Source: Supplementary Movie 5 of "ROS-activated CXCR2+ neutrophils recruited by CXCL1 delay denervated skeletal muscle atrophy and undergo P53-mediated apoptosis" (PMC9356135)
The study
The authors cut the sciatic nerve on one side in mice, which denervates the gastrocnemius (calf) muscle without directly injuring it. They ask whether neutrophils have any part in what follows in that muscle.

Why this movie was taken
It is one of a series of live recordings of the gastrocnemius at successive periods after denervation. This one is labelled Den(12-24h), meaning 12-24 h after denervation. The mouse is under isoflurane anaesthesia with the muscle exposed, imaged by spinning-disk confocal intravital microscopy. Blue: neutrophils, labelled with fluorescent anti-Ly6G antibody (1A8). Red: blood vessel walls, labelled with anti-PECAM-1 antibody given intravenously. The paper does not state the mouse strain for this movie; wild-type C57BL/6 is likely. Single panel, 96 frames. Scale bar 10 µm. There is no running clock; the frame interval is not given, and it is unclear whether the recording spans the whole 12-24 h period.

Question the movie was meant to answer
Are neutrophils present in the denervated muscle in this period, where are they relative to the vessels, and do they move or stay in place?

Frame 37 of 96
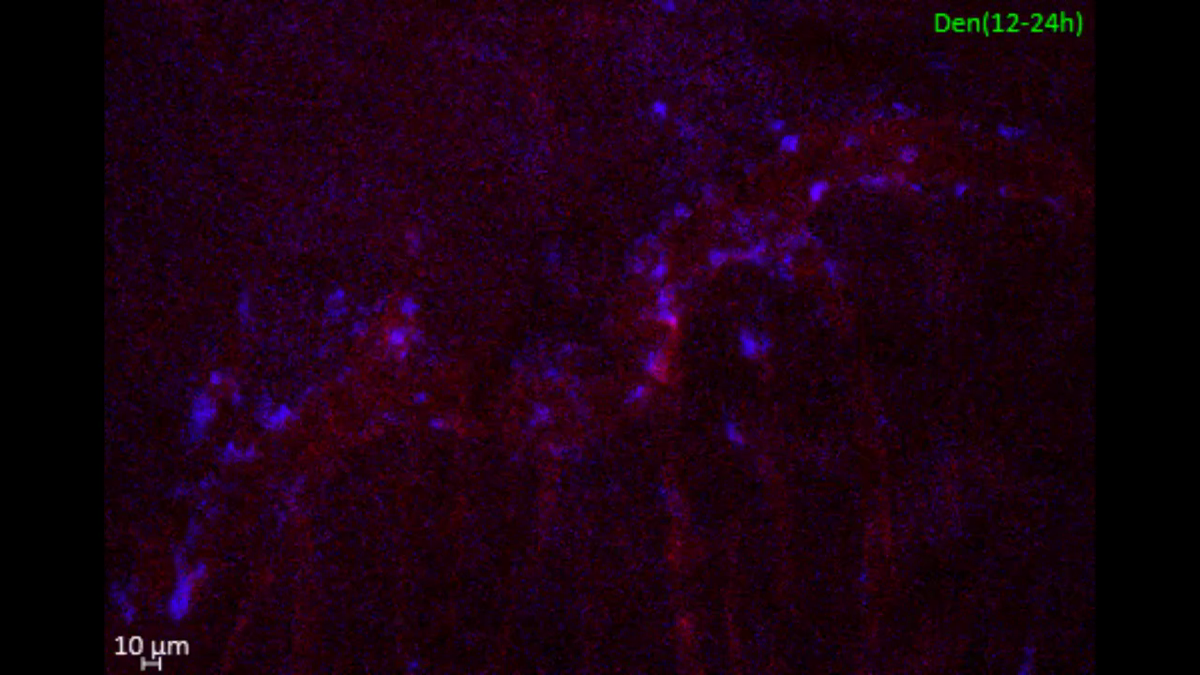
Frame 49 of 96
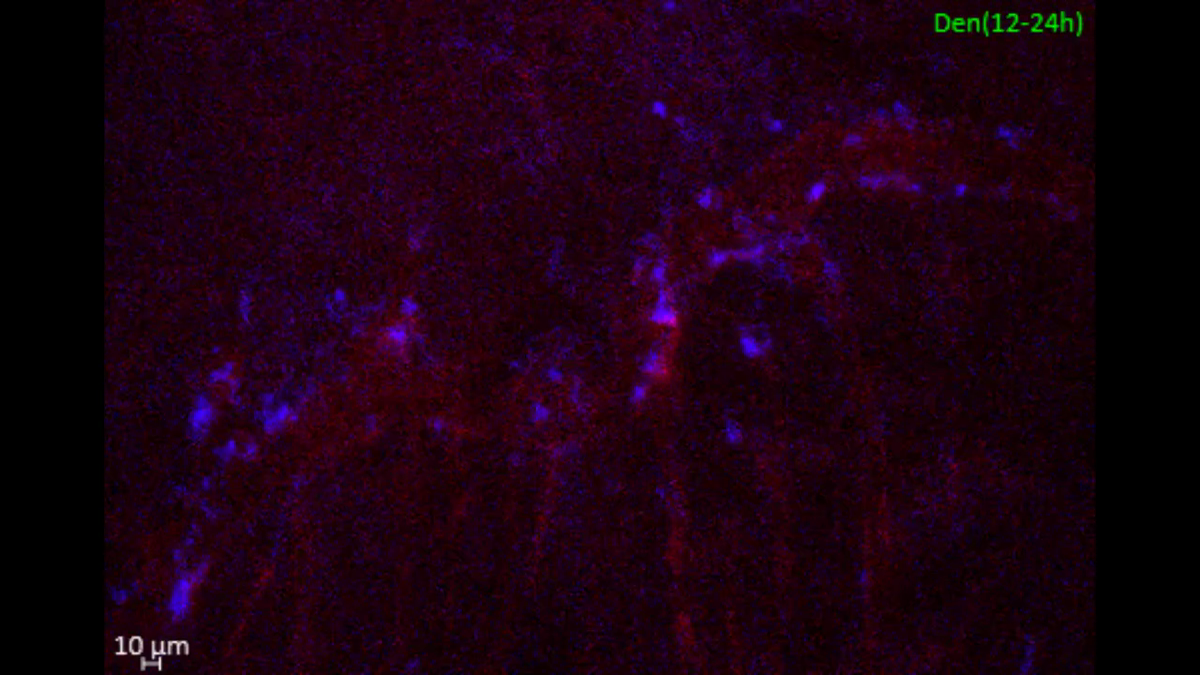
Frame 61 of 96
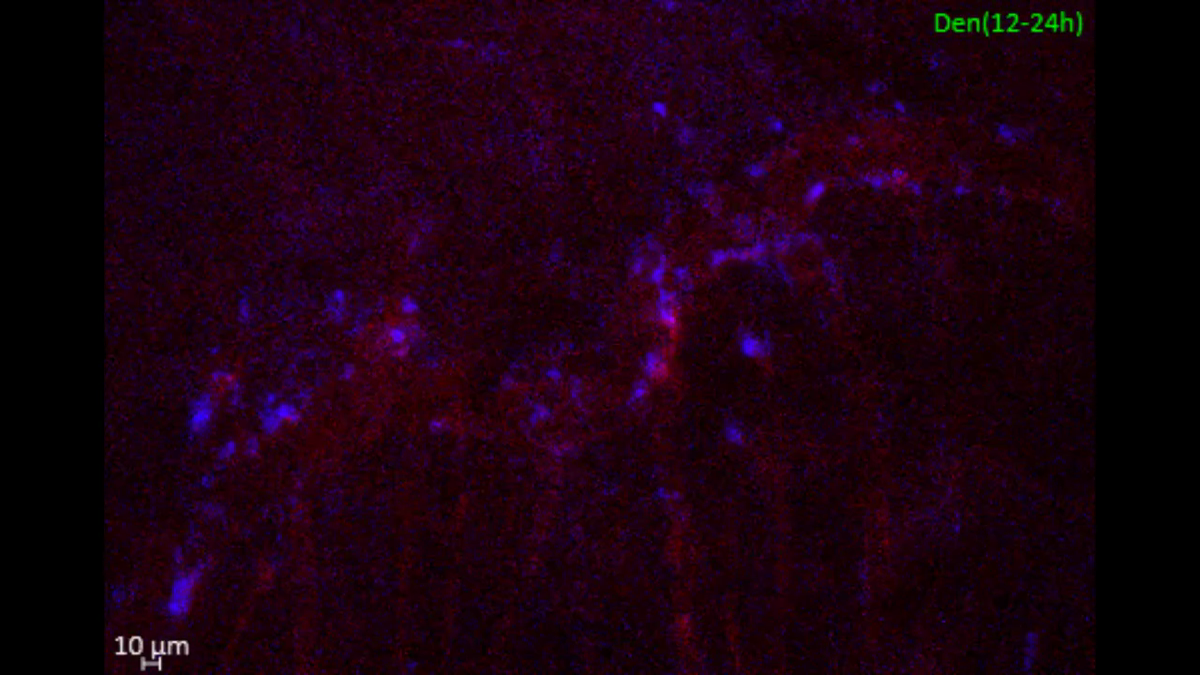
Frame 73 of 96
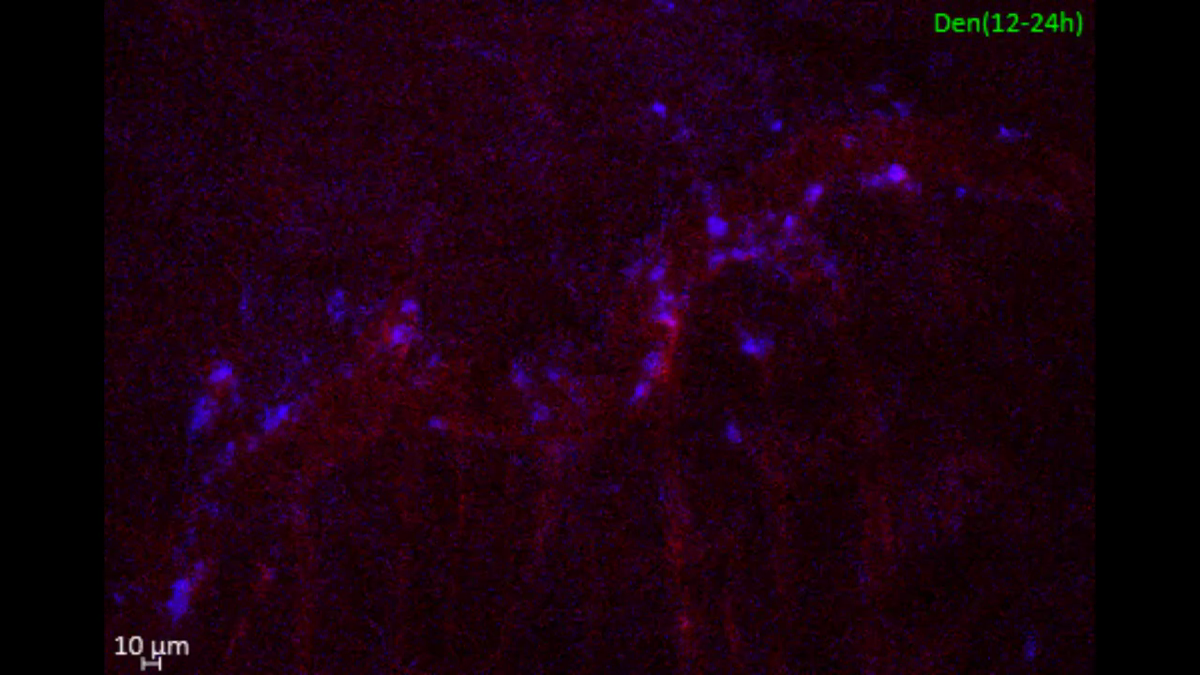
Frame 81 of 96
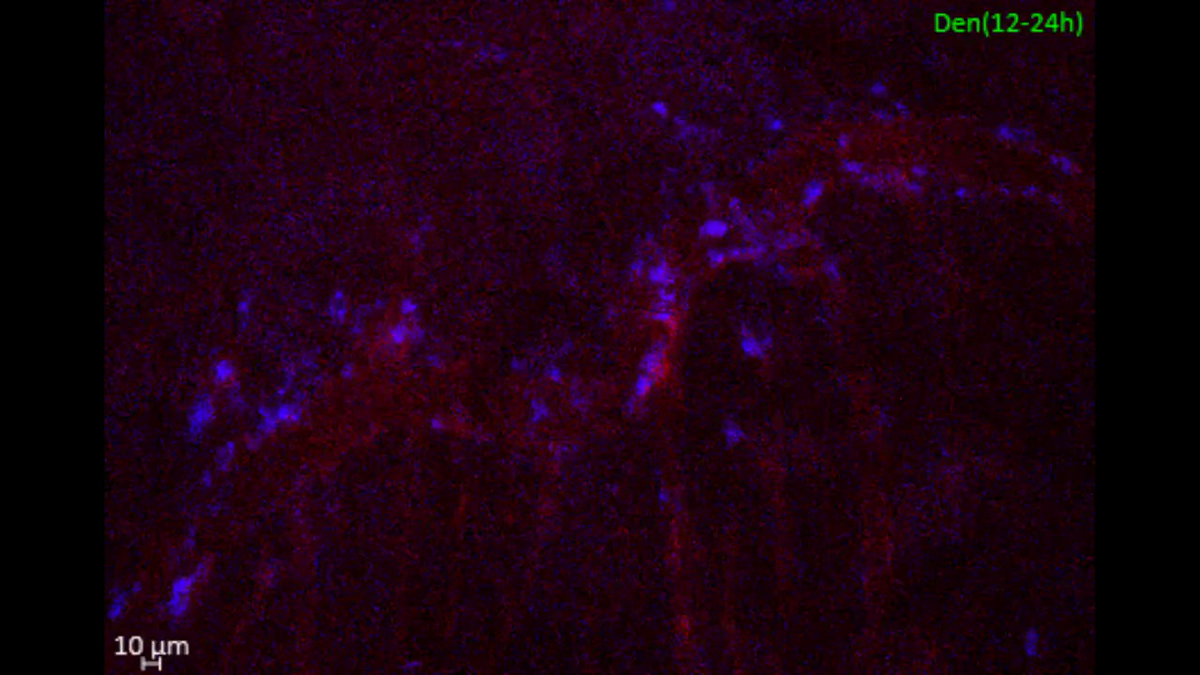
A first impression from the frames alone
A neutrophil appears far from the venule and stays, aligned with the muscle capillaries. Seen: a slim, elongated Ly6G-positive body is absent from the early sheets, becomes visible at about frames 37-44, and recurs at the same place in most later sampled frames. Its long axis runs close to the direction of the faint PECAM-1 streaks between the fibres. The notes do not mention it. Known: muscle capillaries are narrower than a rounded neutrophil, so cells deform to pass and can lodge there. Inference: it is probably retained in a capillary. This would be a second mode of retention, away from the venule, and one that could affect perfusion of denervated fibres. Entry into focus or into the field edge is a real alternative, and no vessel is clearly resolved around it.

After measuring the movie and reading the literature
Lone neutrophils lodge in small muscle vessels
In calf muscle whose nerve was cut, one stretched white blood cell appears between two frames at the edge of the view, far from the main vein, and stays to the end while creeping and shortening; its vessel cannot be seen, but two cells in earlier recordings stop in the same way inside visible narrow vessels.

What could not be tested comes first: no z-stack, no plasma marker beside these cells and no sham recording. Position inside a lumen in this movie, blocked flow, and denervation as the cause are therefore untested.

The sighting itself is real, for one cell. At the lower right, well below the venule, nothing exceeds background in 35 of 35 early frames; from frame 36 an elongated Ly6G-positive body is present in 61 of 61. The field does not drift and nearby spots do not step.

Two details change the description. The cell enters through the bottom edge, so its route is hidden. And it does not simply stay: its tip creeps about 10 µm in 60 frames, while its visible length falls from about 19 to 9-10 µm at nearly constant total signal. It looks like a deformed cell rounding up as it edges forward. Its tip was already 14 µm inside the field at first sight, a step about 85 times its later rate. That suits delivery by flow, unless time was skipped there, which I could test only weakly. A second elongated body, in frames 63-70, comes and goes within single frames: not every such cell is retained.

The vessel is the weak point. Red signal under the cell is only 0.69 of the field median; a faint ridge beside its track before arrival is 2.3 times the local spread and slightly offset. A capillary is inferred here, not seen.

Other movies show the behaviour more clearly. At 6-12 h a neutrophil inside a PECAM-outlined narrow tube leaves one spot after frame 43, is about 45 pixels on by frame 45, and stays to frame 192. At 3-6 h another appears at frame 166 along a small vessel and stays to the end. These share a field, so probably one mouse. Overall, 3 of 4 arrivals examined stayed and 2 of 4 are in a resolved vessel; they were selected, and my automatic search was too unreliable to give rates or to prove absence at 0-2 h.

The paper reports crawling and accumulation in vessels generally, calls vessels unobstructed, and marks only the venule at 1 day. Elongated neutrophils crawling in and occluding capillaries are described in infected skin (PMC4192594). What remains new is the setting, on a few cells. The idea that this starves denervated fibres has no support here, and the albumin movie, which fills small vessels at 1 day, does not encourage it. Plasma dextran and z-stacks in denervated and sham muscle would settle the matter.

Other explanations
(a) Extravascular neutrophil walking in from the edge, about 14%: it does enter at the edge and no vessel is resolved. Against: entry step about 85 times the later rate, and a second body appears and vanishes in single frames about 65 µm inside the edge. A long unrecorded gap between frames 35 and 36 would remove the speed argument; frame difference is not raised there, but that measure is mostly noise and a weak test. (b) Entry from another depth, about 10%: whole-field refocusing is unlikely, but one cell moving vertically is not excluded, for either M5 body. (c) Debris or antibody aggregate, about 6% (the Methods say anti-Ly6G was applied topically): the shape change with nearly constant signal argues for a living cell. Within the vessel reading, active crawling and passive creep are not separable; lead advance, then rear retraction, then lead advance hints at crawling. Topical labelling also gives no help in deciding inside from outside.

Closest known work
Nearest: PMC4192594 (opened): neutrophils elongated 'like sausages' crawl in skin capillaries under 10 µm around an S. aureus bead, 35-40% of capillaries occluded, behaviour not noted with sterile beads. Same: elongated shape, slow motion, small vessels. Differs: infected skin, many cells, perfusion tested. Left as new: only the setting, a few cells in denervated, not directly injured muscle. PMC4010495 (opened): neutrophils in mouse quadriceps after exercise, counted at postcapillary venules. PMC11710454, PMC11710767, PMC7303150, PMC8962364 (abstracts only): neutrophil or leukocyte stalls in brain capillaries. PMC9356135 (source, opened): vessels in general. Searches on denervated muscle found no match, within this open-access index only.

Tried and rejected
Whole-field drift and focus step: not found at frame 36. Frame gap: not detected, but the test was weak. Automatic search for events: rejected as a count. The first version found both known M5 bodies, but also many unverified hits in M5, M4 and M6; the second missed both known bodies; the third found the second body but not the main one, and gave 2 hits in M5, 3 in M4, 25 in M6, 1 in M3 and 4 in M1. Of these I checked the M3 hit (good), one M6 hit (not convincing) and the second M5 body; the 4 M1 hits were not inspected one by one, so absence at 0-2 h is not established. The M4 cell was found by eye. The red rise at the body after arrival is not used, because blue may bleed into red. Real speeds are not given: no frame interval is stated.

